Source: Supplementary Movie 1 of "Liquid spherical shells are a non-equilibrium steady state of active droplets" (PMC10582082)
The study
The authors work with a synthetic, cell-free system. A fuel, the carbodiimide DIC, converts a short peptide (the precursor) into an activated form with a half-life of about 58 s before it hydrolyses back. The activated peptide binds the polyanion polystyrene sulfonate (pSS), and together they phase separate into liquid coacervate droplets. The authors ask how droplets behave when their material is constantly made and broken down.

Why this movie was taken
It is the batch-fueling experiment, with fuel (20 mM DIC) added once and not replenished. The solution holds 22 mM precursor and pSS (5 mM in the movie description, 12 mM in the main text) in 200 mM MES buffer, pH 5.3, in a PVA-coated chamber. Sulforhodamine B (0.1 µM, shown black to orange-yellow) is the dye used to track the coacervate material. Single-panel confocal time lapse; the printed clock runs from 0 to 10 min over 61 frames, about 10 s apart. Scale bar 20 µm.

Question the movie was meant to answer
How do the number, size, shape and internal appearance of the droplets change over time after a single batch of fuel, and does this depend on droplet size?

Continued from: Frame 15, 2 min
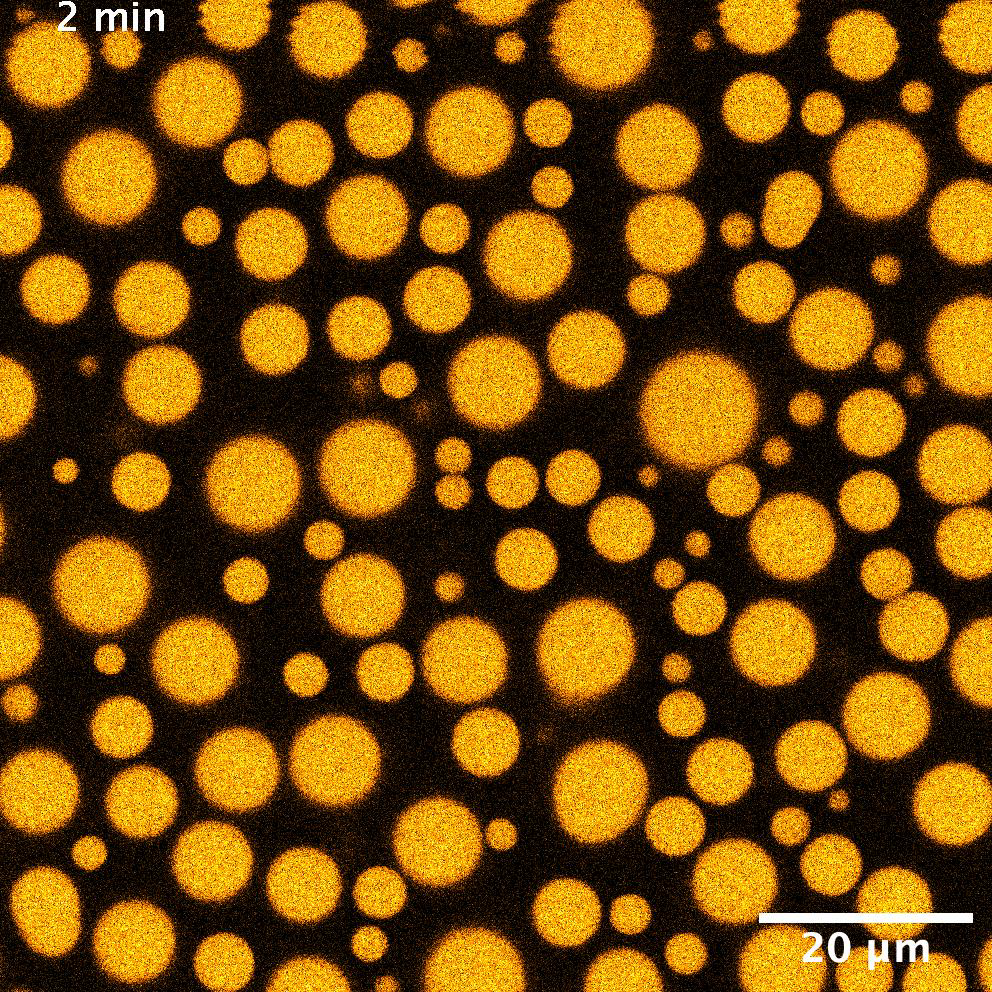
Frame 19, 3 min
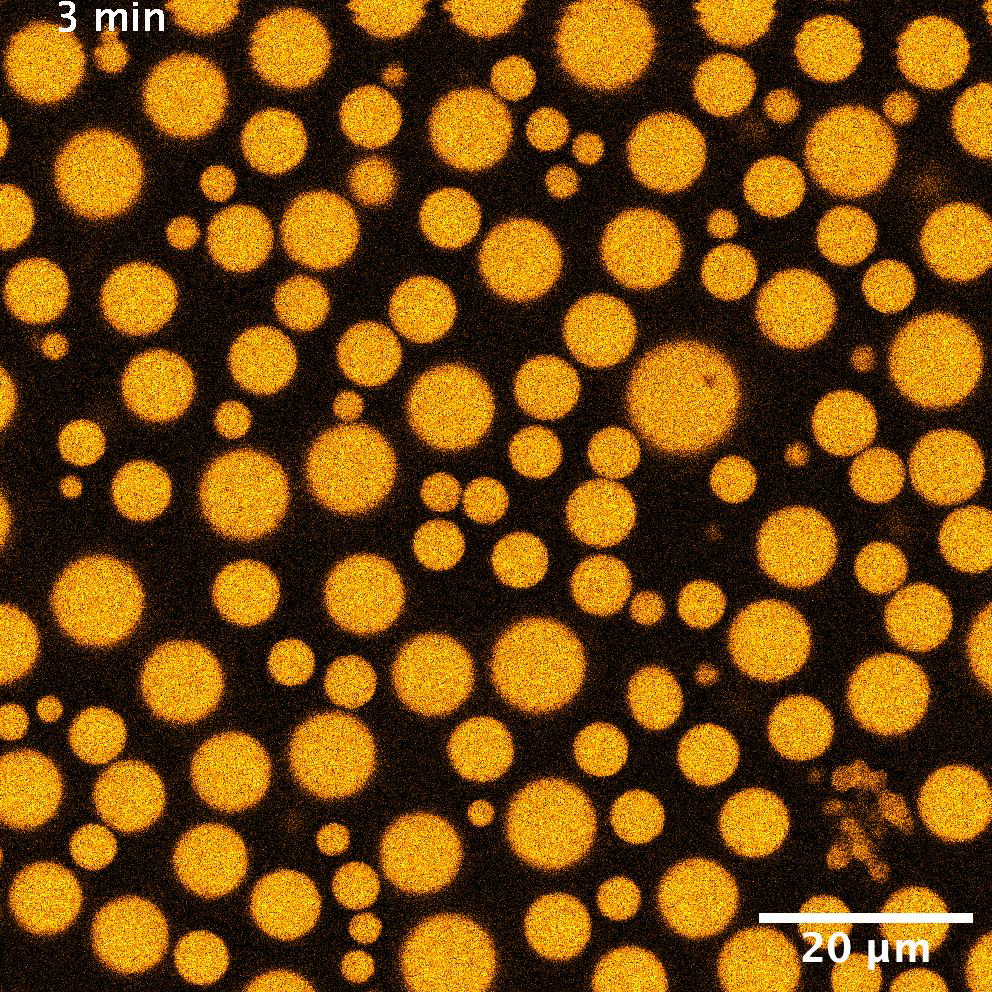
Hydrolysis now seems to be outpacing activation. Over about 40 s, apparently unmerged droplets of roughly 8-11 µm became about 4-7% narrower, or some 15% smaller in volume. With no replacement of activated peptide the narrowing should be nearer 15%, so leftover DIC probably still covers part of the loss, or the coacervate slows hydrolysis. Smaller droplets lost proportionally more: those of about 5-6.5 µm narrowed by roughly 9% and those of 3.5-5 µm by about 12%. Part of that contrast may be geometric, because the soft edges of the largest droplets suggest that they are cut away from their equators.

The largest droplet now holds a dark spot, under about 1 µm, where dye is excluded. This may be a first vacuole, dilute phase forming inside as peptide is lost faster than it can be replaced, but one frame cannot exclude an inclusion.

Fusion continues: the dumbbell has rounded, and two small neighbours have joined into an oval. A dim, lobed cluster that appeared among intact droplets has kept an irregular shape for about 30 s. It is probably solid-like aggregate or material stuck to the chamber, not fluid coacervate.

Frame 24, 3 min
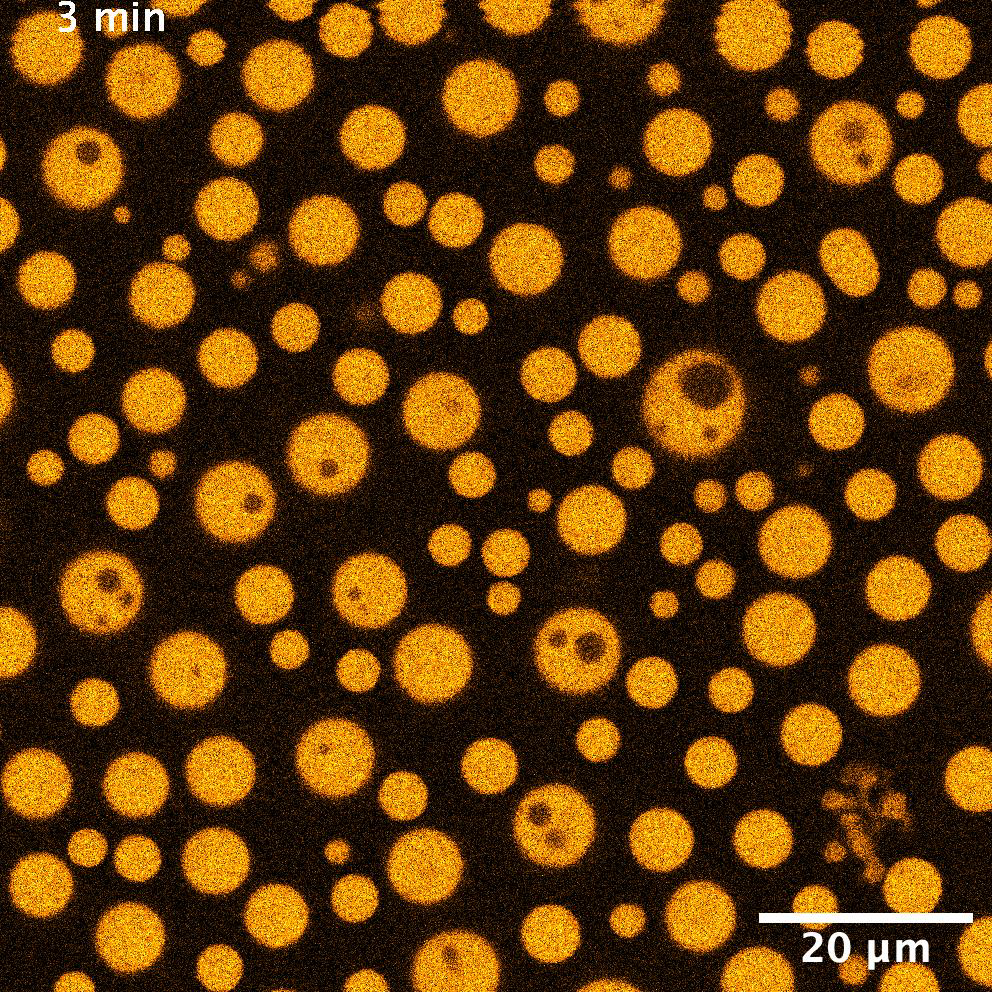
Loss of activated peptide now outpaces supply and splits the large droplets from within. The spot in the largest droplet was indeed a vacuole, not an inclusion. Over about 50 s it was joined by others, which apparently merged into one cavity of 4-5 µm. Vacuoles then appeared in other large droplets, often off-centre, but almost all droplets below about 7 µm stay evenly filled, so breakdown depends on size.

Hydrolysis probably depletes activated peptide throughout each droplet. Small droplets may let precursor and pSS escape fast enough to shrink evenly, whereas long diffusion paths in large ones let dilute phase nucleate inside. For related peptide-RNA droplets, others likewise proposed that the remaining coacervate hinders efflux and so causes vacuoles (PMC7560875). One vacuole vanished within about 10 s, by expulsion or by leaving the focal plane.

Droplets of about 3.5-5 µm narrowed by roughly 17%, close to the 18% expected without replenishment, so little activation probably remains. Those above about 6.5 µm narrowed by only 10-11%, perhaps because dilute phase is trapped inside them or because they are cut away from their equators. A new oval suggests that fusion continues, and round vacuoles suggest the coacervate is still fluid.

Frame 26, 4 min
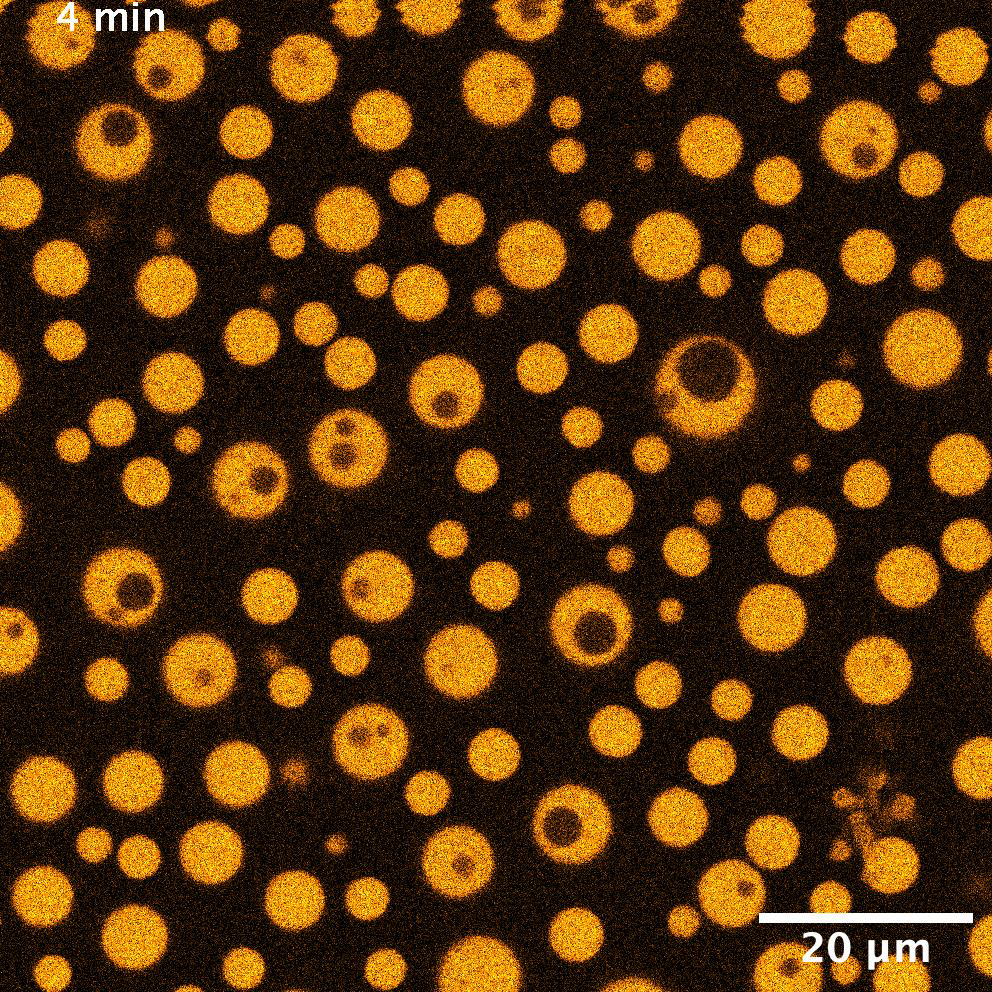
Hydrolysis now runs with little visible replacement, and the dilute phase it releases is gathering inside the large droplets. An 8 µm droplet held vacuoles of about 3 and 2 µm. They joined into a lobed cavity within roughly 10 s, then rounded to about 4 µm. Adding the two volumes predicts only 3.3 µm, so that cavity probably also gained dilute phase. The largest droplet barely narrowed while its off-centre vacuole grew from nearly 5 to about 6 µm, so it is hollowing into a shell.

Most other droplets narrowed by about 5-10%, bracketing the 7% expected over 20 s if volume tracks unreplenished activated peptide, so the DIC is probably nearly spent. New vacuoles appeared in droplets of about 6.5-7 µm, while smaller ones mostly shrink evenly filled. Vacuolation therefore reaches slightly smaller sizes than first seen.

Two large droplets lost a distinct vacuole within about 10 s, by expulsion or by its leaving the focal plane. The earlier oval is round, so the coacervate remains fluid.

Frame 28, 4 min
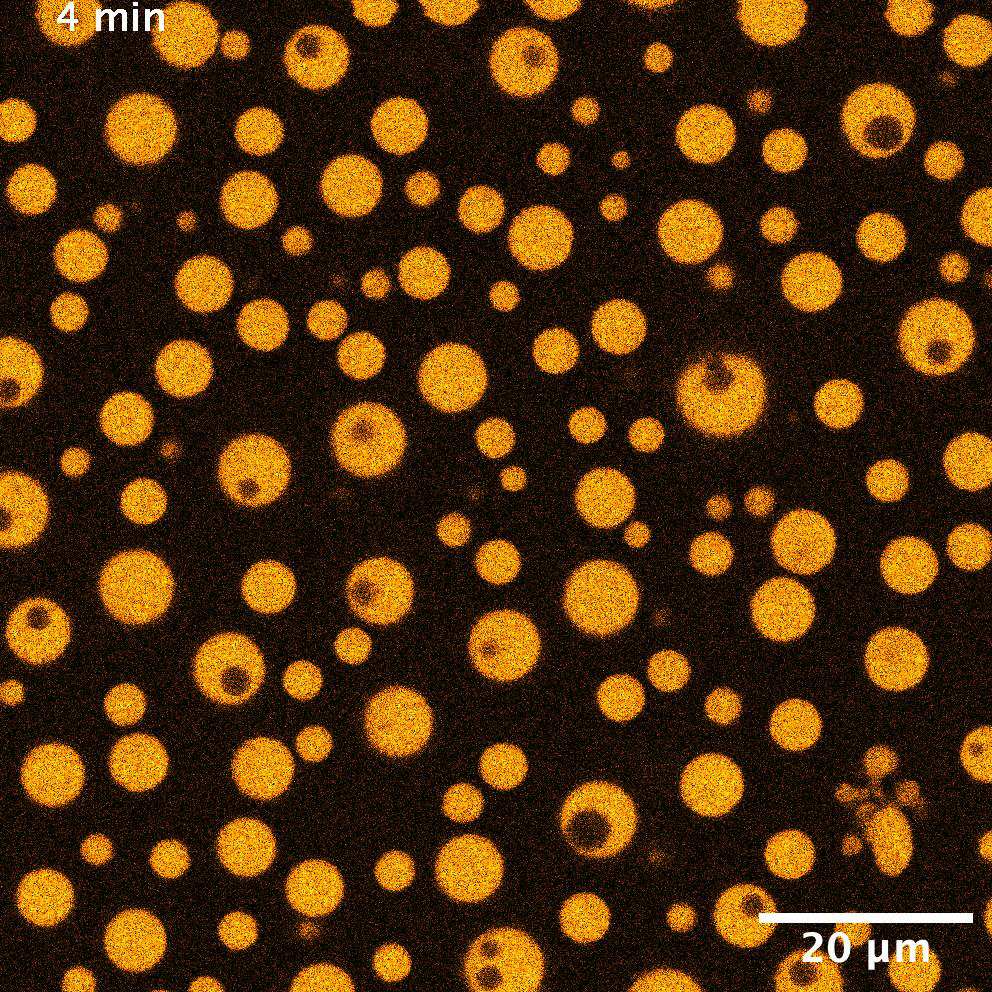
Large droplets now expel the dilute phase that accumulates inside them, while hydrolysis continues to nucleate more. In the largest droplet, the vacuole grew from about 5.6 to 6.6 µm, leaving only a thin coacervate cap on one side. Within the next 10 s or so, the droplet shrank from about 9.3 to 8.2 µm, keeping only a cavity of 2-3 µm near that edge. Subtracting the lost cavity's volume predicts nearly this size, so the cap probably ruptured and interfacial tension closed the shell.

Four other droplets lost vacuoles of about 2.5-4 µm. One briefly kept a small notch at the rim where its cavity had been. Together this makes expulsion likelier than the focal-plane explanation I left open earlier.

Vacuoles appeared or enlarged in other large droplets, some of them evenly filled before, so the process is staggered. Smaller droplets narrowed by about 5-9% without vacuoles, still near the unreplenished rate. A droplet touching the irregular cluster became elongated at similar estimated volume, probably by wetting it or starting to merge.

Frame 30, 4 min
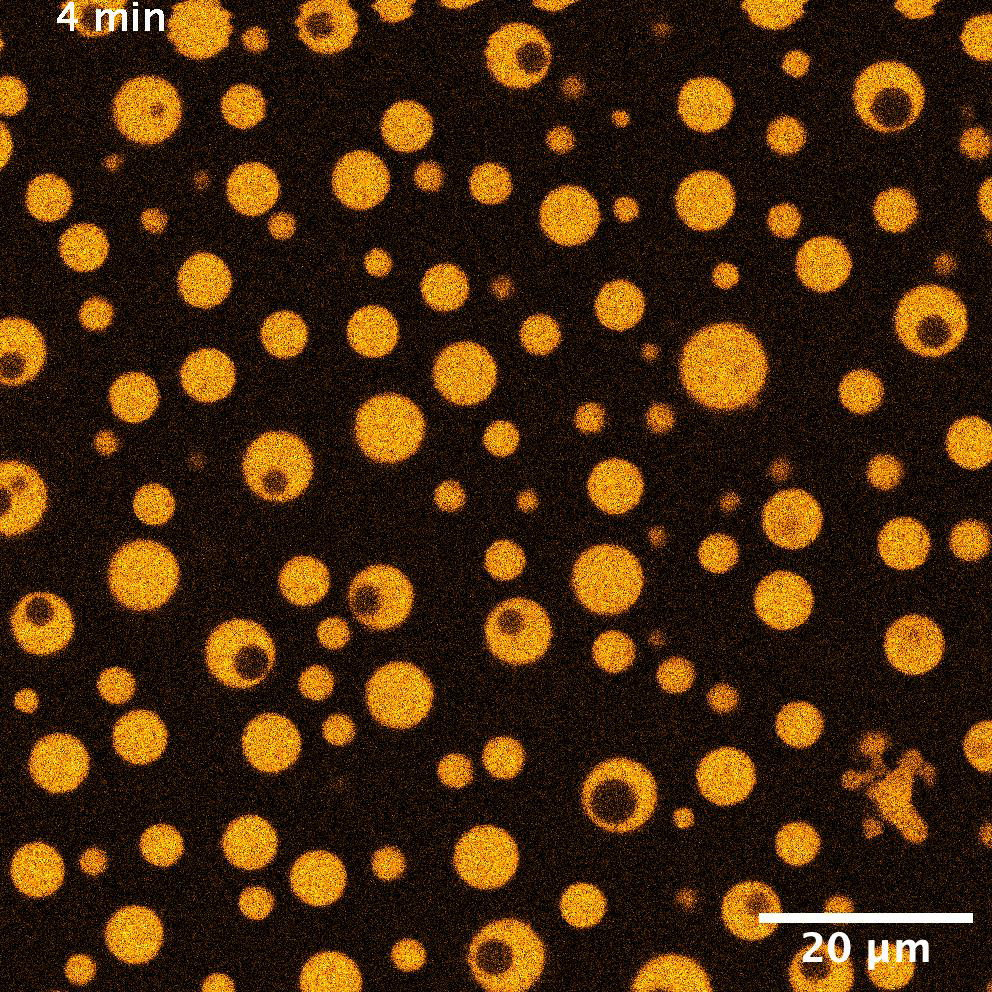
The large droplets are cycling through cavity growth and expulsion while hydrolysis continues to shrink the whole population. The largest droplet shed the cavity left at its rim within about 10 s and is now evenly filled at about 8.1 µm, so a hollowed droplet can seal and recover. A 7 µm droplet lost its vacuole too, probably by expulsion. Elsewhere vacuoles still grow (one from about 3.9 to 4.3 µm inside a shrinking droplet), two small ones have apparently merged, and a new one has nucleated in a droplet evenly filled before.

Filled droplets of 5-7 µm narrowed by about 5-7%, near the unreplenished rate. Several below about 3.5 µm narrowed by 10-20% and dimmed, perhaps dissolving faster because of their large surface for their volume, although focus drift could contribute.

Fusion persists: droplets of about 3.7 and 4.5 µm apparently became one of 5 µm. The elongated droplet has spread into the irregular cluster without rounding up, supporting wetting of a solid-like scaffold.

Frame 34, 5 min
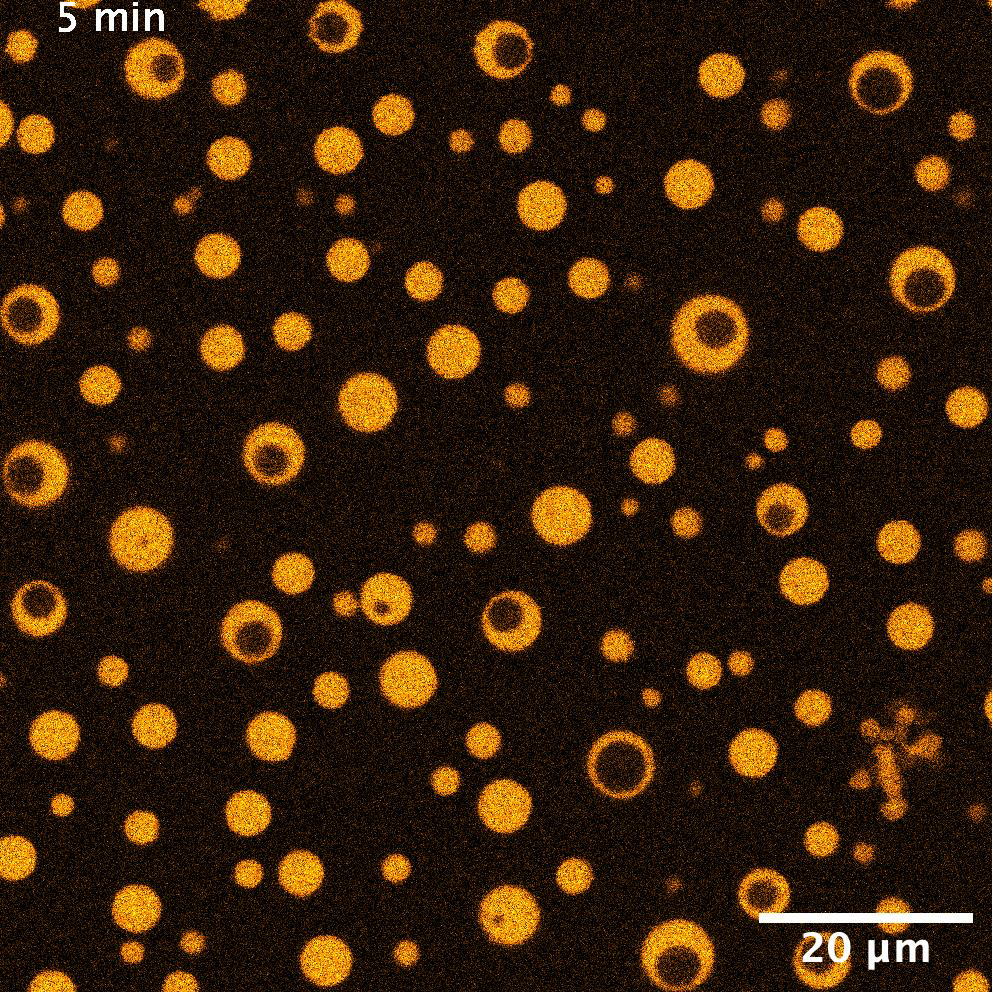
Hydrolysis now runs essentially without replacement, and large droplets that purged themselves fill with dilute phase again. The largest, evenly filled at the start, first developed diffuse dark patches, then two vacuoles of about 2.5 µm that merged within about 10 s into one of about 4 µm. That exceeds their summed volume (3.2 µm), so dilute phase kept accumulating. Its recovery was therefore only temporary.

This droplet narrowed from about 8.1 to 7.3 µm; without its cavity, the remaining coacervate is about 62% of the starting volume, matching 40 s of unreplenished decay. Filled droplets of 3.5-6.5 µm narrowed by about 17-18%, slightly more than the 15% this decay predicts, so they may be starting to lose material faster than peptide hydrolyses.

Another vacuole grew from about 4.2 to nearly 5 µm, leaving a thin closed shell. Two other droplets shrank abruptly, keeping only tiny cavities, probably after expulsion. Vacuoles now occupy droplets of about 5 µm that were nearer 5.5-6 µm earlier, while smaller ones still shrink filled.

The droplet that had spread over the irregular cluster is gone, leaving beaded strands. Its coacervate coating probably dissolves like the free droplets, exposing a scaffold that does not.

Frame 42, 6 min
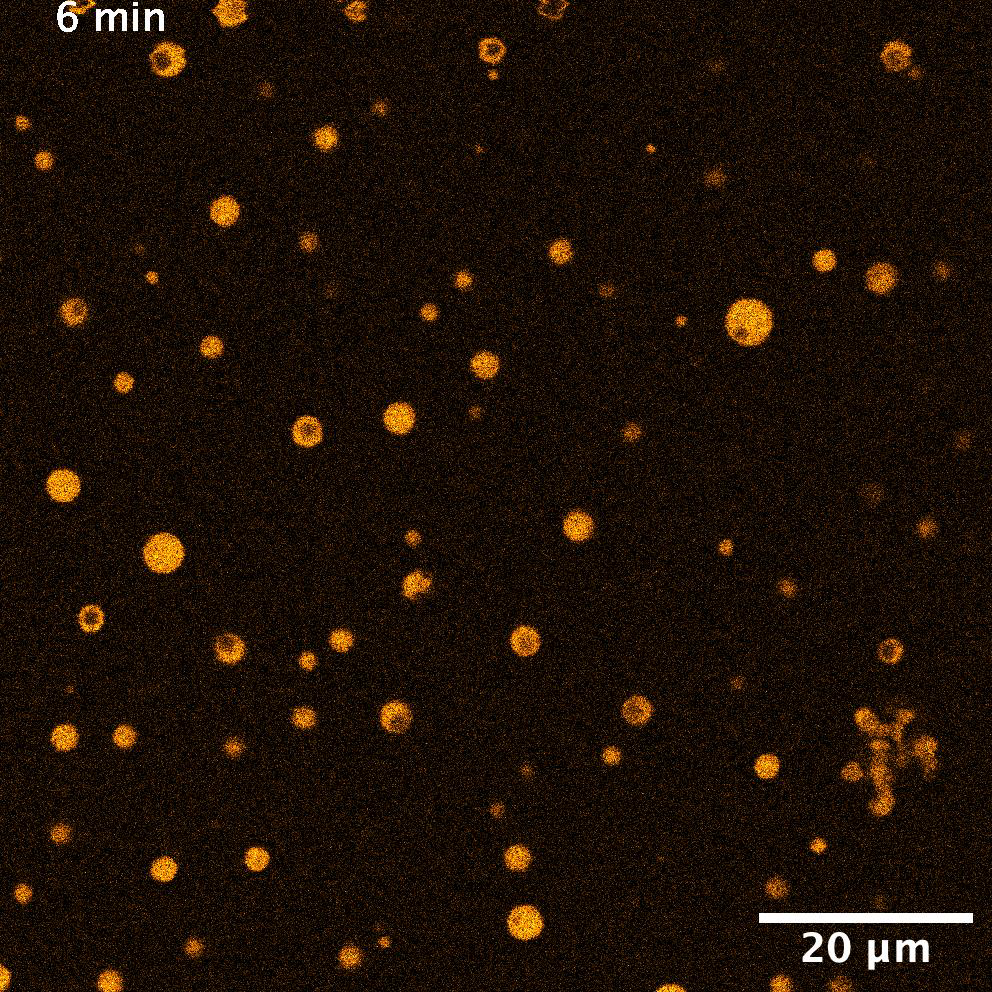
The population is now collapsing faster than hydrolysis alone would predict. Over roughly 80 s, filled droplets of about 5.5-6 µm narrowed to 3-4 µm, leaving about 15-27% of their volume; unreplenished decay predicts 38%. Probably activated peptide is nearing the minimum concentration for phase separation, so droplets dissolve before it is all spent. Many small ones have disappeared, although focus drift may contribute.

Large droplets also repeatedly burst and resealed. The largest purged its cavity, shrank from 7.3 to 4.4 µm and now has a small new vacuole. A thin shell of 4.7 µm became a filled 3.4 µm droplet within about 10 s, while another kept a smaller cavity after contracting. Vacuoles now reach droplets near 3 µm, including one long evenly filled, so no fixed size protects against them.

One notched and several angular droplets may be collapsed shells rounding more slowly, perhaps a stiffer or low-tension coacervate. The notched one held an off-centre vacuole about 10 s earlier, which fits a cavity opening at the rim. The irregular cluster keeps nearly the same extent, so a solid-like scaffold probably remains once its coating has gone.

